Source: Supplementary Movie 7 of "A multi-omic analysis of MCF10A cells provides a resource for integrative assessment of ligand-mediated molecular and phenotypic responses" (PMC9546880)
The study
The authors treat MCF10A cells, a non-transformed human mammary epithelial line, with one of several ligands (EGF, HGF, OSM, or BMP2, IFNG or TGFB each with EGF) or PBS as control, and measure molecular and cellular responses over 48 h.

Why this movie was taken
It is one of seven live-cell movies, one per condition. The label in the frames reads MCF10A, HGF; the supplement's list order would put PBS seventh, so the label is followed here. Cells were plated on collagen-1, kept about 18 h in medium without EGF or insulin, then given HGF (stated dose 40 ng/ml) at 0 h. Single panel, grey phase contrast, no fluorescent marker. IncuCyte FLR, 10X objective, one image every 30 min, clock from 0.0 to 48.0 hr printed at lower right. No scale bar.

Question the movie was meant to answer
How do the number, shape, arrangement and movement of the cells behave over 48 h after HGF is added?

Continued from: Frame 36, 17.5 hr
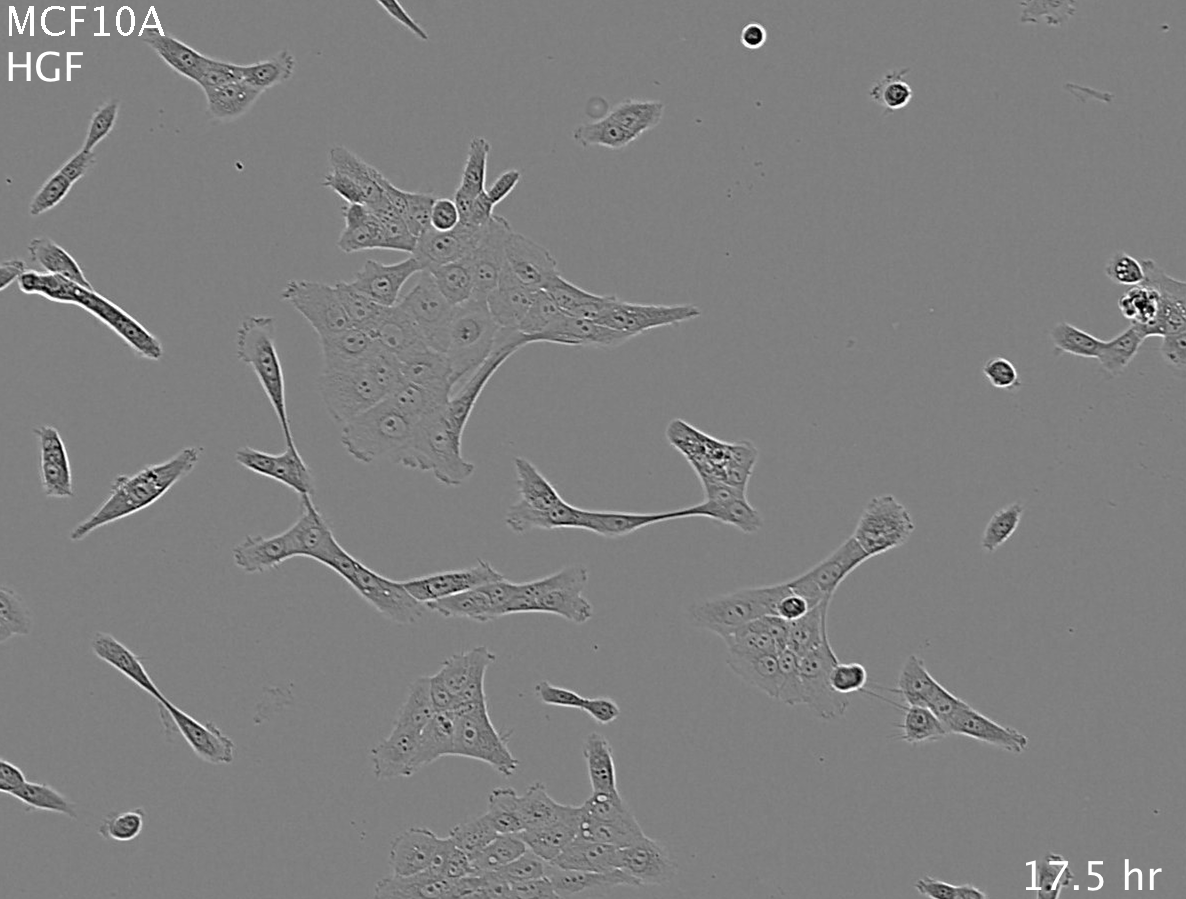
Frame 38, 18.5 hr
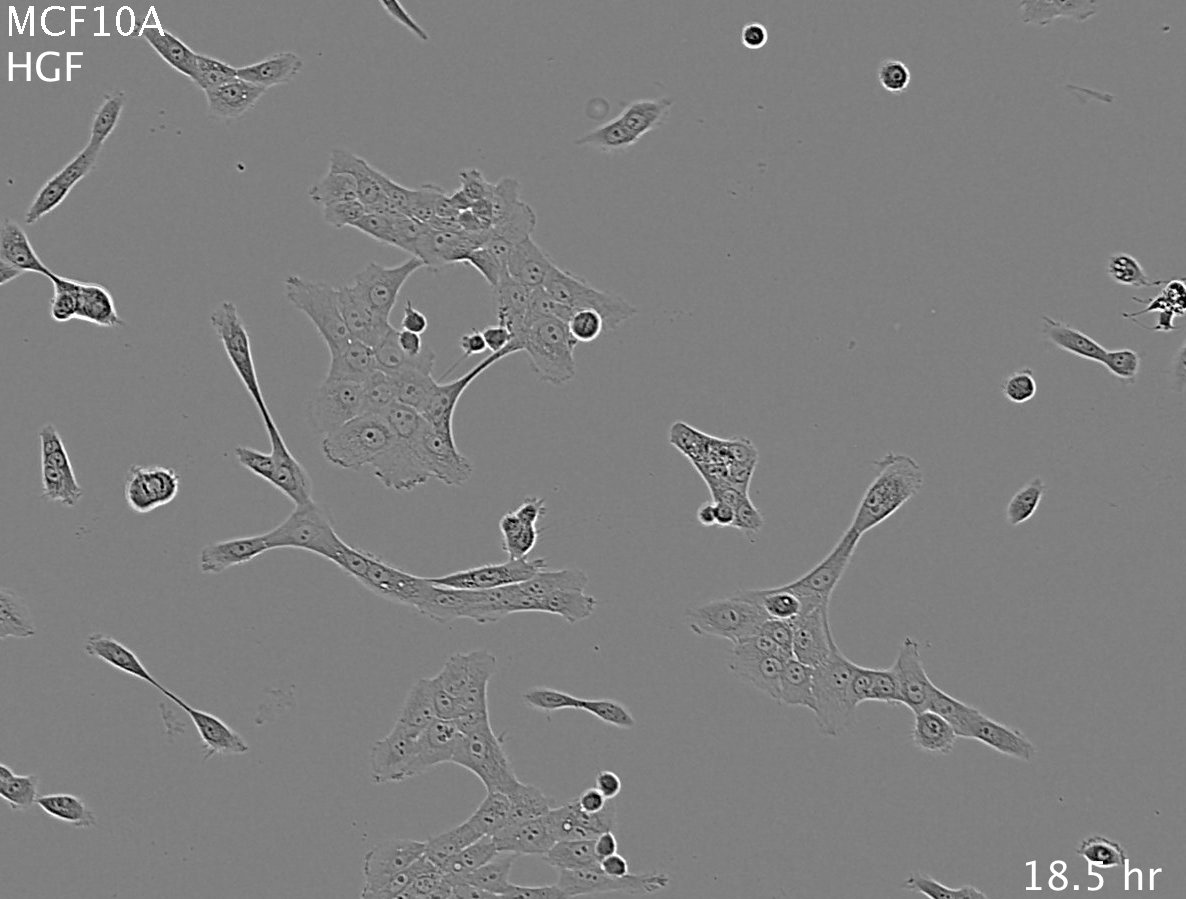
A burst of divisions is now reshaping the MCF10A colonies. The large island tears open between 17.5 and 18.0 hr, with a rounded cell at the edge of the split and two stretched cells spanning it; by 18.5 hr two round sister pairs sit on the rim of a wide gap. Dividing cells loosen their matrix grip, so neighbours under traction probably pull the thin sheet apart there. The bottom cluster, which joins the branched colony's lower lobe by 18.0 hr, opens a slit then and has two round pairs close to it at 18.5 hr.

Division can also repair a link. The rounded cell beside the triangular colony becomes two flat cells reconnecting it to the right-hand group by 18.0 hr, so it was probably mitotic. Meanwhile, the mid-field bridge snaps; its tethered cell retracts into the compact group, where two small round cells, probably sisters, appear. The left-hand spindle rounds, then becomes a two-lobed body, probably dividing.

Since 16 hr, newly rounded bodies have appeared about twice as often as over the preceding four hours, whereas the PBS movie shows hardly any sister pairs at these times. That supports delayed cell-cycle entry driven by HGF. At far right, the blistered body fragments, strengthening the case for apoptosis.

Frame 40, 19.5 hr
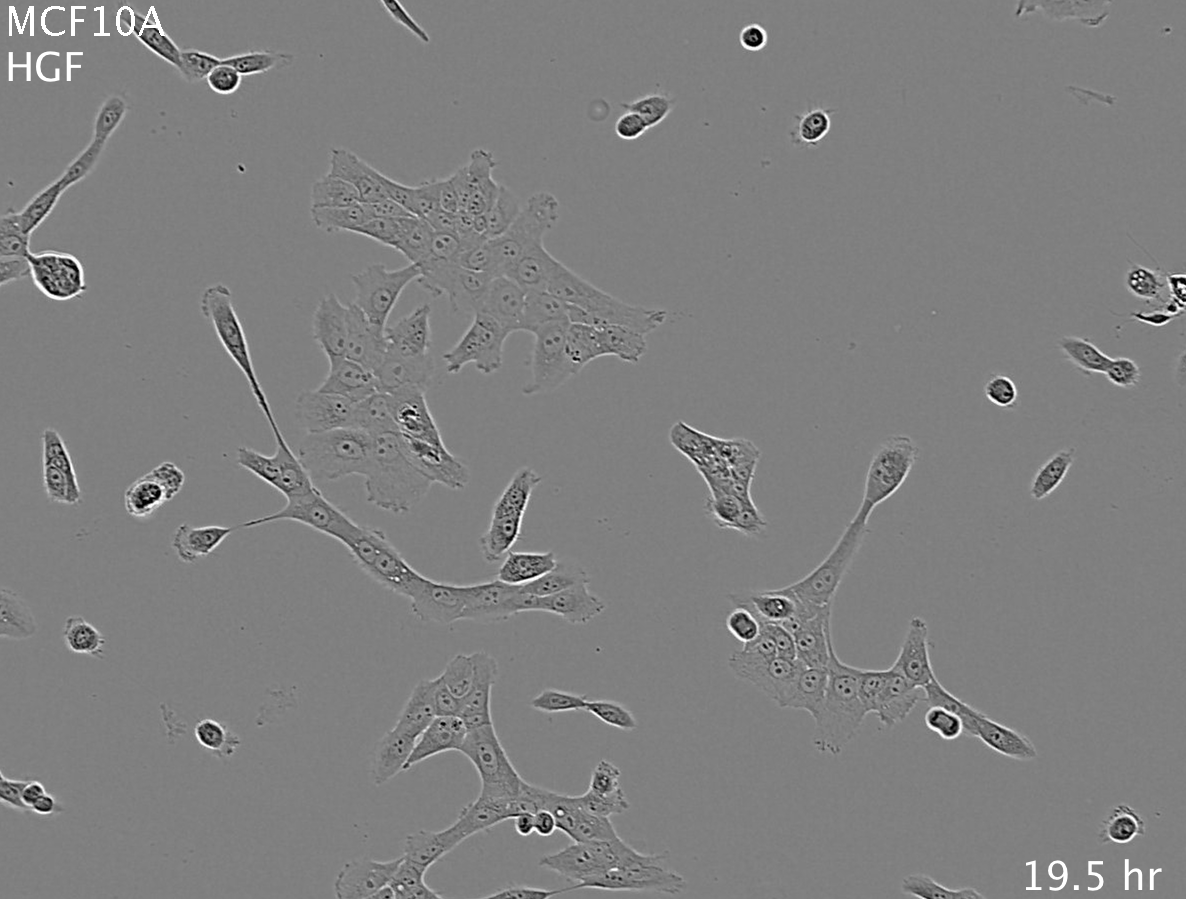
Completed mitoses are giving the MCF10A cells back their grip, but traction continues to open the sheets. In the large island, the stretched bridge snaps by 19.0 hr and cells on the lower lobe recoil into a dense, contracted edge. Both sister pairs flatten there, with ruffled margins facing the gap, and the round cell on the right side gives way to two flatter cells. The two lobes still hold by a narrow upper link.

The bottom cluster tears too. Its slit widens by 19.0 hr and opens broadly by 19.5 hr, when a new sister pair appears on the rim. Round sister pairs had lain within a cell or two of the slit at 18.5 hr, so mitotic loosening may have helped here as well, although no round cell sat on the rim itself as the slit widened and migration tension also fits.

The lower-left pair's tether breaks by 19.5 hr and both cells recoil into round bodies. More cells round in the upper-left chain, the top pair and the triangular colony, where one is already two-lobed, so the division wave probably continues. The PBS movie has no such wave at this time.

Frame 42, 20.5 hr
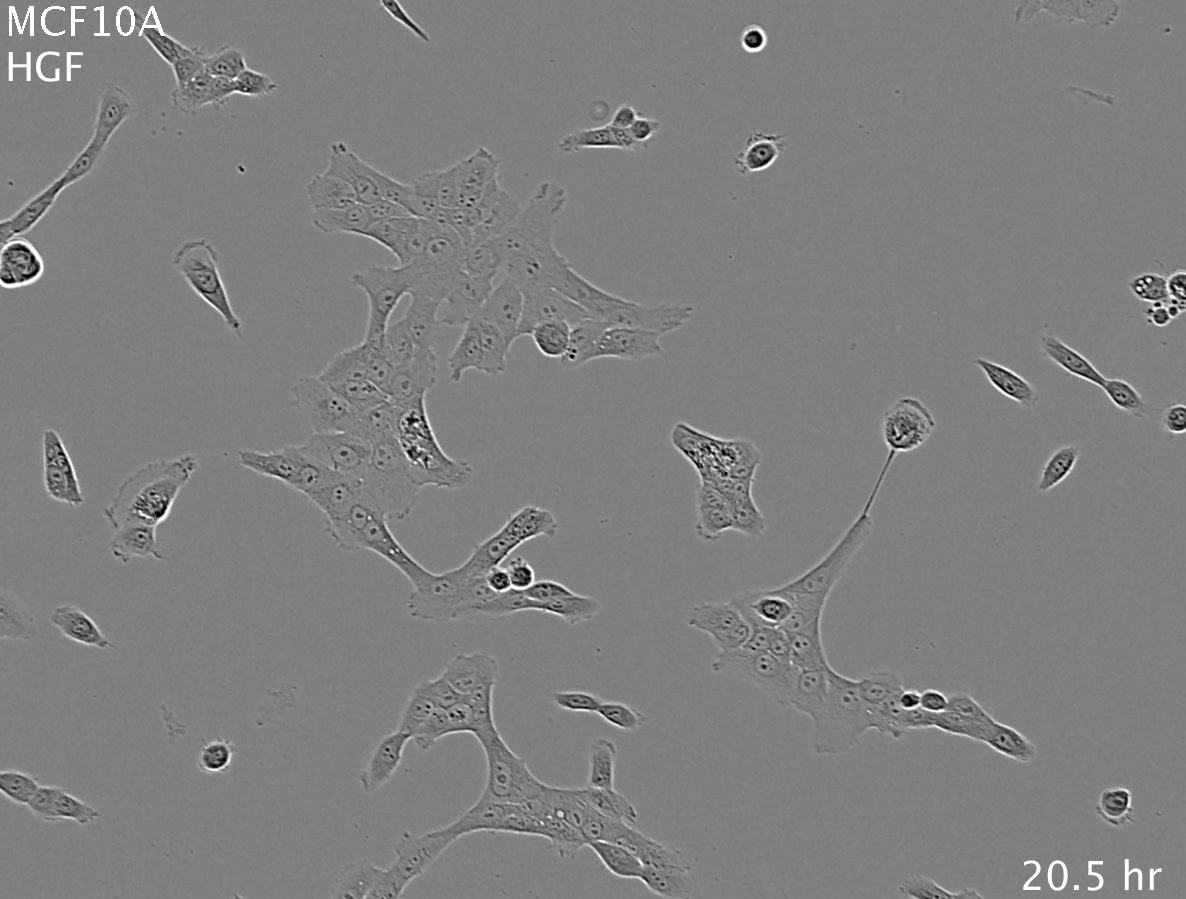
The MCF10A division wave is adding cells, and most daughters re-adhere within about an hour. In the upper-left chain, the rounded cell has yielded two small daughters by 20.0 hr while another cell rounds; by 20.5 hr the group is a flat cluster of about six. The top pair becomes three round bodies, then apparently four cells, and the bottom cluster's sister pair flattens. New pairs appear in the triangular colony and the branched colony's long arm. The latter pair blebbed at 20.0 hr but is smooth at 20.5 hr, favouring cytokinesis over death.

Adhesion is also regaining ground. The long arm closes against the large island and captures the short spindle group left over from the snapped mid-field bridge, while the island's lobes narrow their gap. Its two tethered outer cells detach: one shortens into a teardrop with a broad front and retracting tail, probably Rac-driven protrusion balanced by rear myosin contraction; the other probably joins the lone spreading cell nearby, which has itself just divided or is dividing.

At far right, the fragmenting cells become clustered vesicles, reinforcing apoptosis.

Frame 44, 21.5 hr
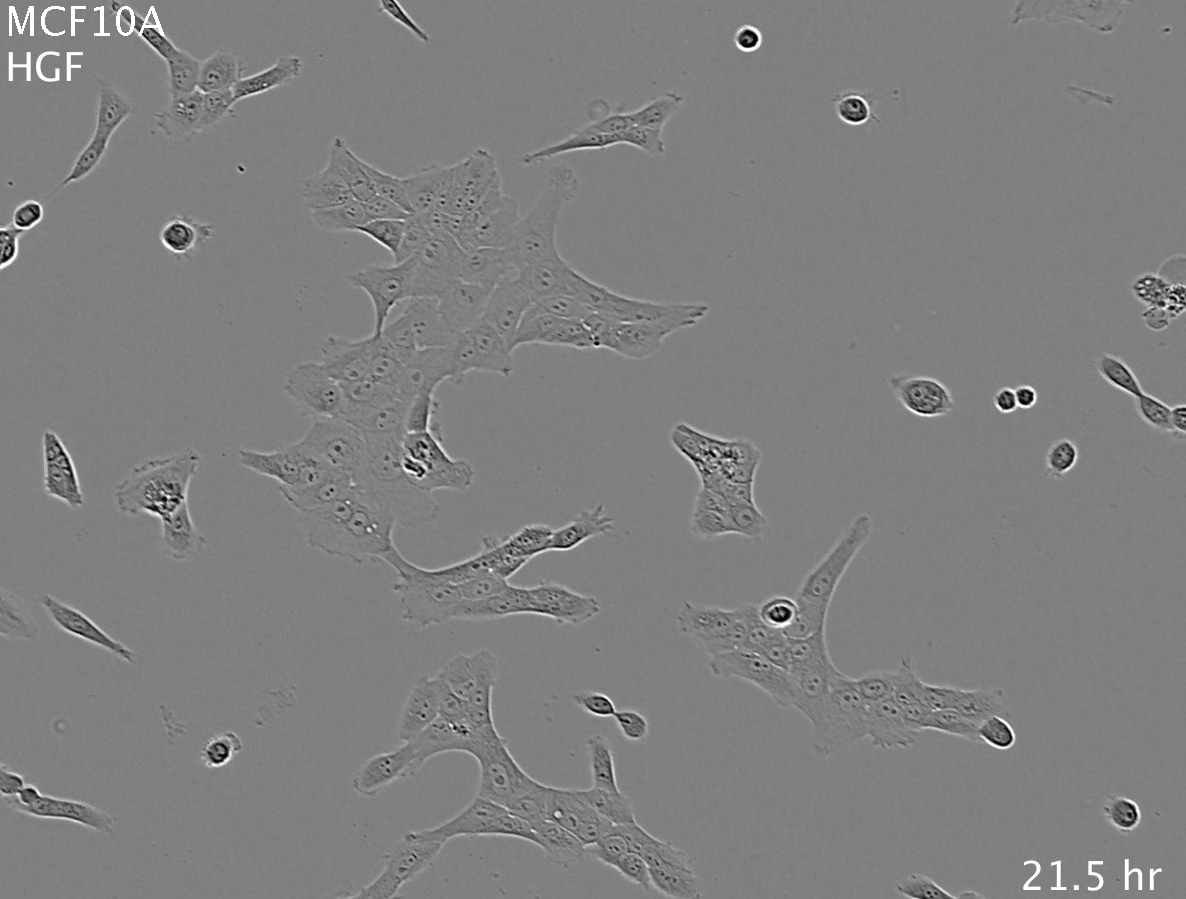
The division wave continues, and mitotic timing is now clear in single MCF10A cells. At right, a lone spindle at 20.5 hr is a two-lobed body by 21.0 hr and two touching round cells by 21.5 hr. In the bottom cluster, a round pair appears at 21.0 hr and has flattened within half an hour. All three earlier pairs, in the triangular colony, the long arm and the top group, have also flattened, so daughters regain matrix adhesion quickly and the top group stretches into a longer sheet.

In the large island, the lobes draw together as cells bridge the former tear, showing that protrusion and renewed contact can repair it.

Traction still releases weak links. The triangular colony's long tether snaps by 21.0 hr, and its round cell re-spreads into an oval by 21.5 hr. The teardrop cell left of the island rounds and stays round, leaving fibres on the collagen; without daughters, retraction and mitosis both remain possible.

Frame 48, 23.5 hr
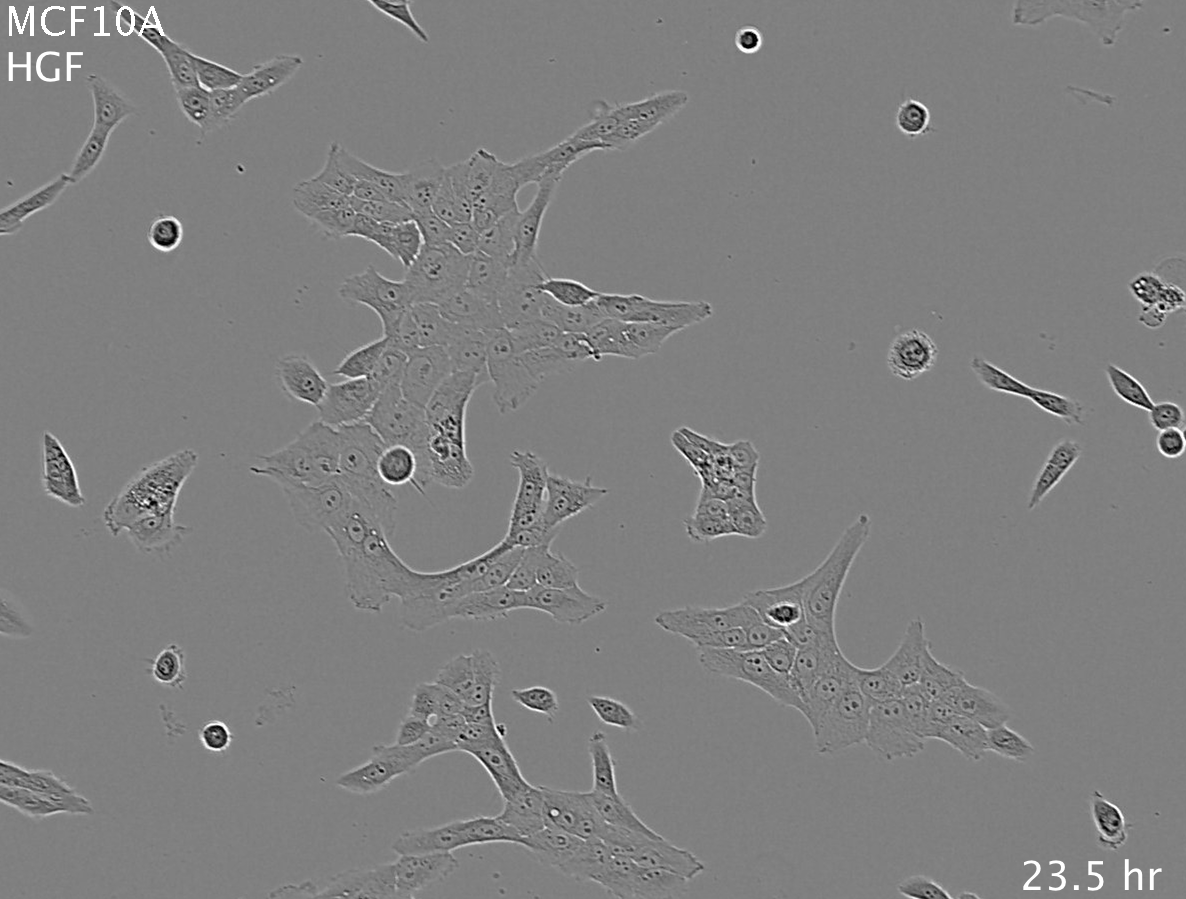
MCF10A divisions continue, and sisters often stay linked while crawling apart. At right, the round pair seen at 21.5 hr re-adheres by 22.0 hr, then stretches into two tapered cells joined at a narrow waist through 23.5 hr, perhaps by a midbody or a persistent junction. The neighbouring oval becomes two round cells by 22.5 hr; by 23.0 hr they are re-adhering, and they then elongate as one slender unit. Another round pair in the large island flattens within half an hour, while a large cell rounds there at 23.5 hr, probably entering mitosis.

Not every rounding is division. The lone cell left of the right-hand pair alternates between ruffled oval and round forms without daughters, so cycles of protrusion and contraction fit better. The teardrop cell left of the island is still round after two more hours, making normal mitosis unlikely.

The top group reaches the island and is joined to it by 23.5 hr, while the pair above the bottom cluster separates: cohesion and dispersal still coexist.

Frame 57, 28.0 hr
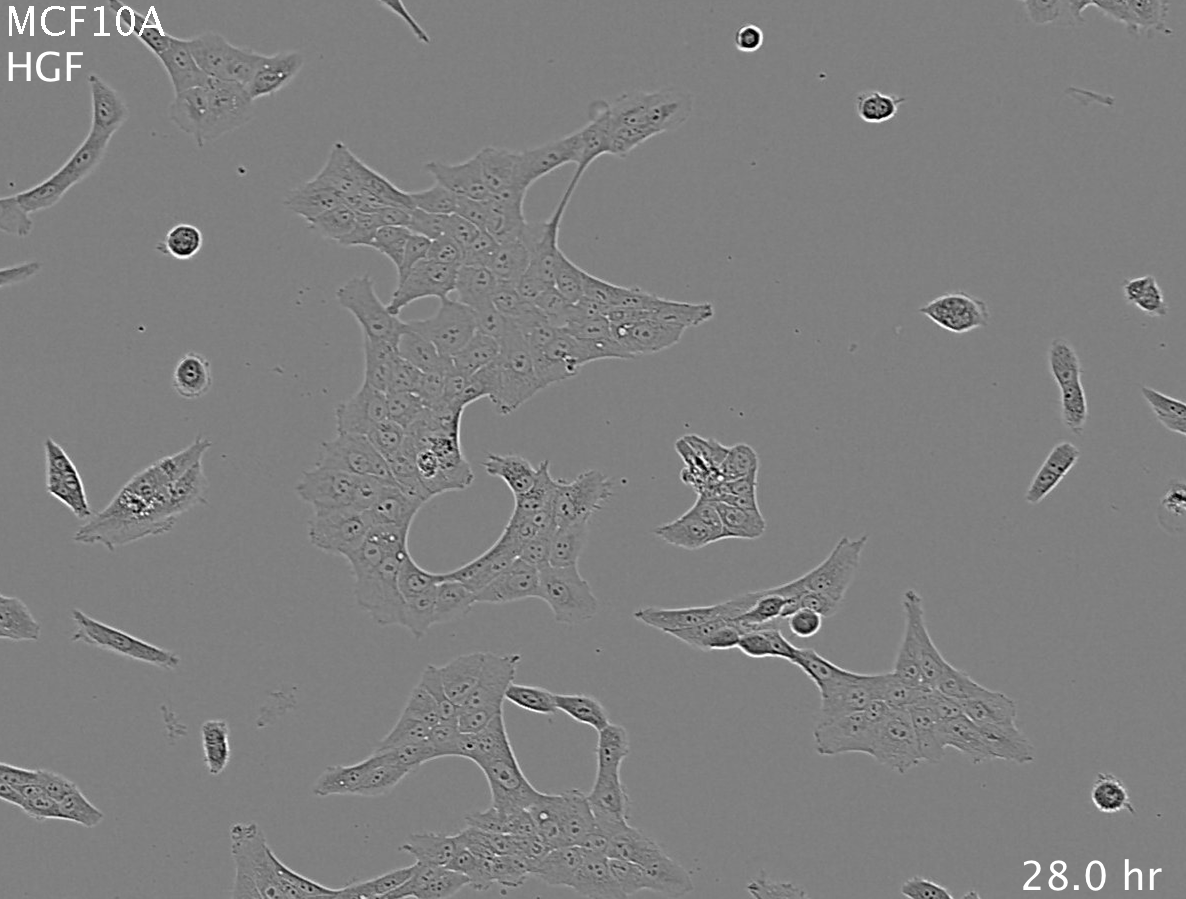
The MCF10A cells are still dividing, and the large island absorbs its daughters faster than mitosis loosens it. At its left margin, two round cells appear by 24.0 hr and a gap opens; at 25.0 hr a cell beside it shows two parallel dark bars, probably separating chromosome sets in anaphase. By 26.0 hr flattened cells have sealed that margin. Four small round cells in the right arm flatten between 26.0 and 26.5 hr, and a rounded rim cell yields a pair by 26.5 hr without breaking the lower bridge. The island's smooth, concave cavity persists, suggesting tension along its edge.

A lone cell at lower left had stayed compact, with small protrusions, since its tether broke at 19.5 hr. It becomes a smooth sphere by about 24 hr and two sisters at 26.5 hr, so most of its rounding was poor spreading before mitosis rather than mitosis itself, and prolonged rounding is weaker evidence against division than I implied. Another lone cell at upper right divides by 26.0 hr.

Above the bottom cluster, separated cells rejoin into an arch, whereas the triangular colony thins to a narrow link. Sustained proliferation and spreading fit HGF, since cells in the PBS movie stay sparse and nearly stationary over these hours.

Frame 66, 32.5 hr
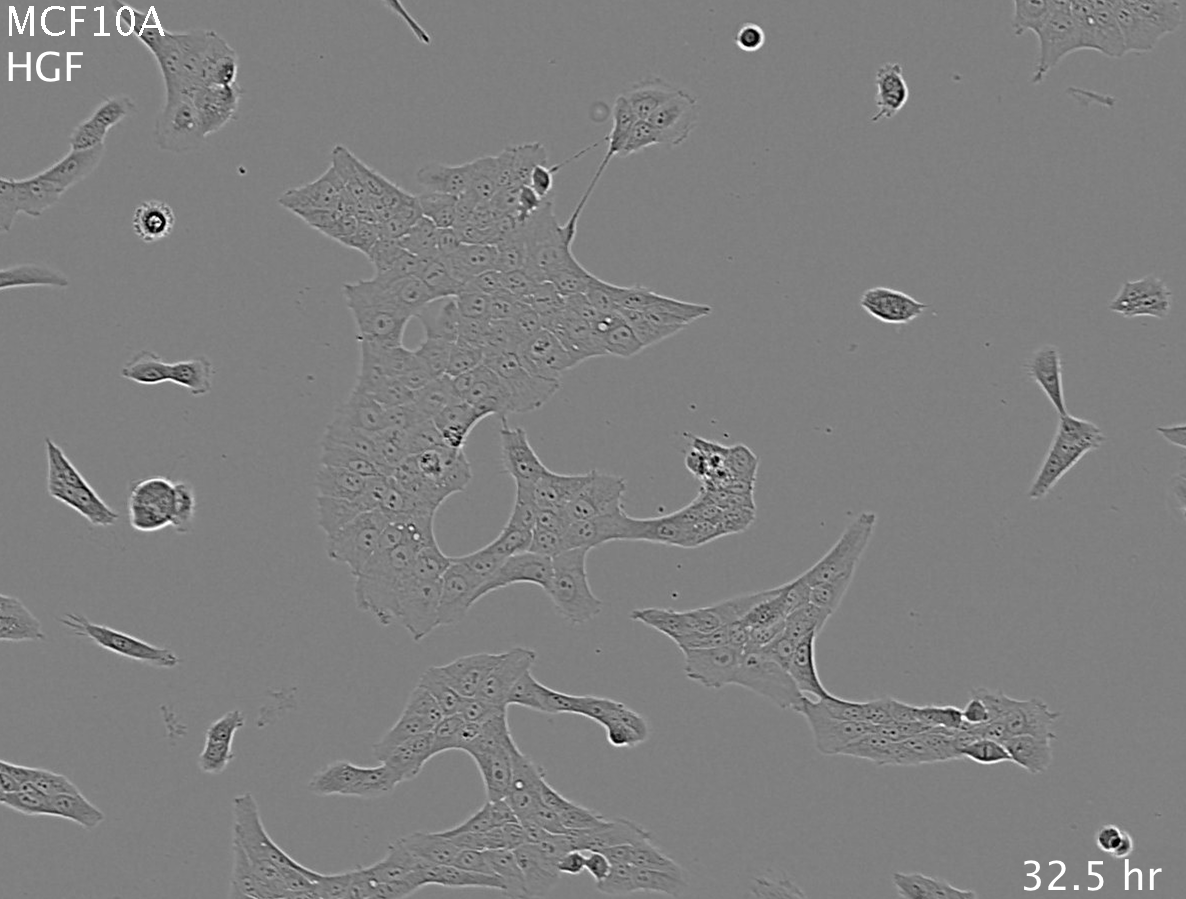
Proliferation continues, and one lone MCF10A cell left of the large island shows how poor spreading differs from mitosis. It stays rounded but fringed with small protrusions through 30.5 hr, turns smooth by 31.0 hr, is two round sisters by 31.5 hr and a stretched pair by 32.5 hr. Its long rounding was therefore mostly interphase, so earlier long-rounded cells were probably not arrested in mitosis. Another lone cell at lower right probably divides at 32.5 hr, so division does not require colony contact.

Division and traction again break links together. At 31.0 hr two round sisters sit at the foot of the arch's right leg; by 31.5 hr that leg has let go, with a round cell hanging from its end, and it stays free. The arch's left tip parts beside another pair at 31.0 hr but rejoins within half an hour. The narrow link in the triangular colony broadens by 30.0 hr, thins to a thread at 31.5 hr as cells round beside it, and is rebuilt by 32.5 hr. The compact group joins the island's right arm by 32.5 hr, while the island's upper lobe pulls away, leaving thin tethers.

At left, the vesicle-rich cell abruptly collapses into a large sphere; mitosis, detachment and early death all remain possible.

